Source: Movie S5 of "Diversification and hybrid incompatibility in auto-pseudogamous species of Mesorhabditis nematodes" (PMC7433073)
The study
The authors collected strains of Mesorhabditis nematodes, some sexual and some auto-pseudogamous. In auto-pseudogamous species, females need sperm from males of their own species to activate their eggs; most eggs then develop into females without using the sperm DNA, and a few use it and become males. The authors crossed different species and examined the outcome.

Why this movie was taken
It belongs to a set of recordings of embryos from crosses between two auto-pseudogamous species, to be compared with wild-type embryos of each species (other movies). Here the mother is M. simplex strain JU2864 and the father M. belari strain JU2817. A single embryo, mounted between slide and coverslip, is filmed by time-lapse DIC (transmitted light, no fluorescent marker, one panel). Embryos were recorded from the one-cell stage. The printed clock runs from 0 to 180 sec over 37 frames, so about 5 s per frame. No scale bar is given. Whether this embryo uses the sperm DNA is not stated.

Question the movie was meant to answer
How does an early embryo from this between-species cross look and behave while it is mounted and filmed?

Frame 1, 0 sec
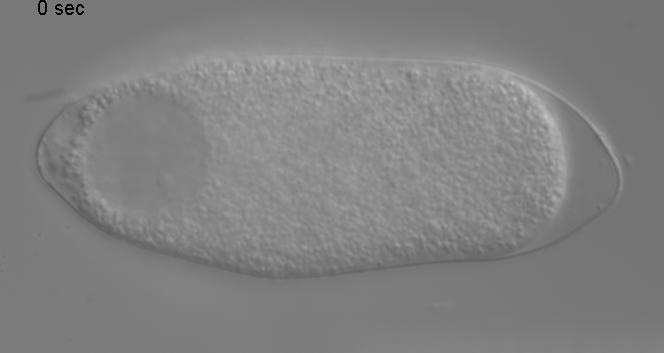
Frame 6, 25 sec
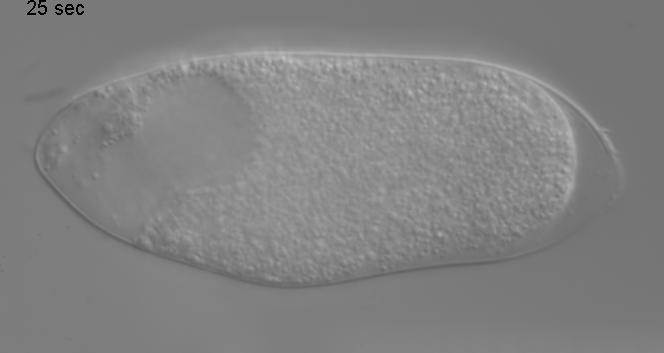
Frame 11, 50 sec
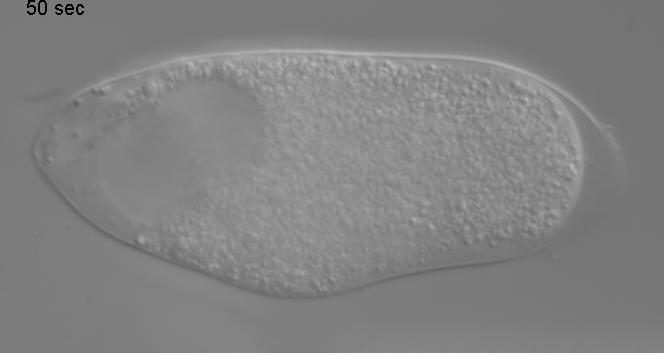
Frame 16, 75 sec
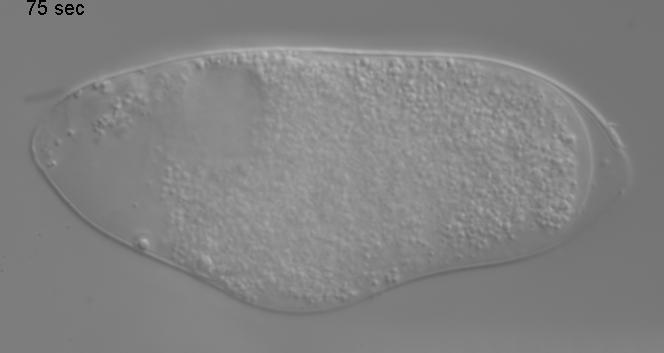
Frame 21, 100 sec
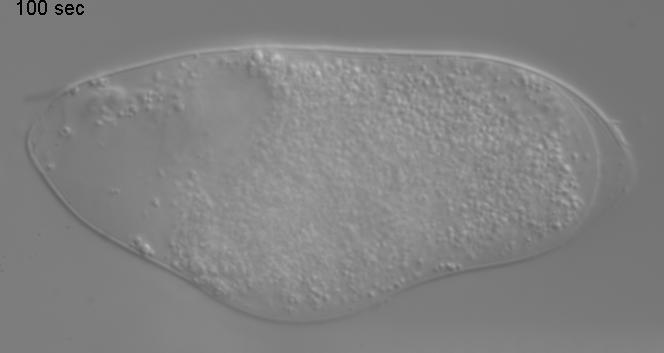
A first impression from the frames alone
The eggshell stretches strongly and locally within three minutes without bursting. Seen: the outline already protrudes on one side at 0 sec. It then widens steadily, about 40% in total, while length grows by only about 9%, and no yolk escapes. Established: nematode eggshells normally resist deformation, and in C. elegans shell and barrier assembly follow fertilization and need a sperm-supplied factor (SPE-11). Inference: this shell is unusually compliant, at least on one flank, because it is immature, thin or poorly cross-linked. Foreign sperm might activate the egg but support shell building poorly. Handling damage or local coverslip pressure could give the same picture in a single egg.

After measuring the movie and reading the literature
Hybrid worm egg swells and bulges when mounted
In three minutes one mounted hybrid worm egg grows 41% wider and 9% longer in outline and bulges on one side without visibly breaking, which fits the badly formed eggshell its authors already proposed but does not prove it.

First, what is untested. Nothing here shows water entering the egg, what its shell is made of, or that foreign sperm caused the fault. My one internal test of swelling was inconclusive. The claim kept is therefore narrow: 1 of 1 egg in this movie swells in outline and bulges, and 0 of 5 eggs in the other movies do.

A fertilised nematode egg normally builds a chitin shell that holds its shape and an inner barrier that keeps water balance. In this egg, from an M. simplex mother and M. belari father, the outline does not hold. It widens 41% at the bulge, lengthens 9% and gains 39% in area over 180 s. The background is fixed to 0.3 px, and most of the rise precedes refocusing. With the same tracer, mid-length width in one intact hybrid and four wild-type eggs changes by -4 to 0% over 180 s. No yolk escapes.

"Strong local stretch" is more than one focal plane shows. The perimeter rises 12%, the bulging contour about 6% in a fixed window, and widening of 13-17% is seen near the ends too. An egg flattened at constant volume would need only 7-9% more circumference. Shell strain may be anywhere from under 10% to about 40%.

Inside, the nuclear outline is lost, yolk-free fluid spreads and the cell edge advances. The yolk share of the outline falls from 0.74 to 0.59 by frame 31, as dilution predicts, but is 0.72 at frame 37 after refocusing, which counts against it. The cell does not fill the gap at the pole.

The paper uses this movie to illustrate that 13 of 30 hybrid embryos exploded during mounting, 4 of the remaining 17 being irregular, and suggests an improperly formed shell, osmotic shock and fragility. Seventeen of 30 did not explode, and no wild-type count is given. C. elegans supplies the precedent: chitin-deficient eggs are misshapen, swell in water and burst, and oocyte OOPS-1 with sperm SPE-11 is needed for the shell. A weak shell is thus the likeliest cause (about 70%); coverslip flattening and injury to this egg remain open. An elastic shell, or one weak on a single flank, is not shown.

The figures opened (2, S3, S4, Table 1) show no bulging egg. What is added is small: a time course, the asymmetry, and the fact that a film captioned as leading to explosion ends with an egg not visibly broken. The finding is already in the source paper.

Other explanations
(1) Coverslip flattening with a normal shell, about 12%. For: one plane, slide and coverslip mount, only 7-9% circumferential stretch needed at constant volume; final yolk share unchanged (0.74 at frame 1, 0.72 at frame 37). Against: 0 of 5 other eggs widen and a plain squeeze does not explain a one-sided bulge. Flattening of a weak shell cannot be separated from the best explanation.
(2) Injury to that flank during dissection or mounting, about 12%. For: outline already asymmetric at 0 s; single egg. Against: 13 of 30 hybrids failed by the paper's count, wild type called resistant.
(3) Normal but immature shell, about 5%. Against: a large nucleus of pronuclear size is present, and in C. elegans the shell is complete by anaphase II.
(4) Imaging artefact, about 1%; background fixed.
(5) Shell truly elastic ('compliant') rather than thin or yielding: cannot tell, since no unloading is filmed.

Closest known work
Nearest: PMC7433073 (source, opened), same movie and same explanation. Left as new: only the outline measurements, the flank asymmetry and the absence of visible rupture by 180 s. 
PMC1635065 (passages opened): C. elegans gna-2 and chs-1 eggs lacking chitin do not hold a rigid oval, swell in water and burst; mutants or RNAi, not hybrids. 
PMC5603424 (passages opened): review; spe-11 eggs have only a chitin cap near the male pronucleus, so a sperm defect can leave an uneven shell. 
PMC12273631 (passages opened): OOPS-1 with sperm SPE-11 needed for the shell; oops-1 eggs osmotically sensitive with a chitin defect. 
PMC13042291 (passages opened): egg-1 egg-2 embryos permeable, some rupture during imaging. 
PMC7196560 (passages opened): shell modulus falls after bleach and chitinase.

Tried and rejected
Gradient-threshold segmentation failed on the faint flank and pole; replaced by the path tracer. Yolk-share test of swelling against flattening: focus- and threshold-dependent, inconclusive. Shell contrast as a thinning test: the bulge is already fainter at frame 5, and DIC direction and focus confound it. Threshold-based control widths in a check were noisy; replaced by the same tracer as the main movie, whose pole traces in controls were still unreliable. Control kymographs show roughly parallel shell lines with slow drift. Volume of revolution (+83%) rejected as it assumes a round section.

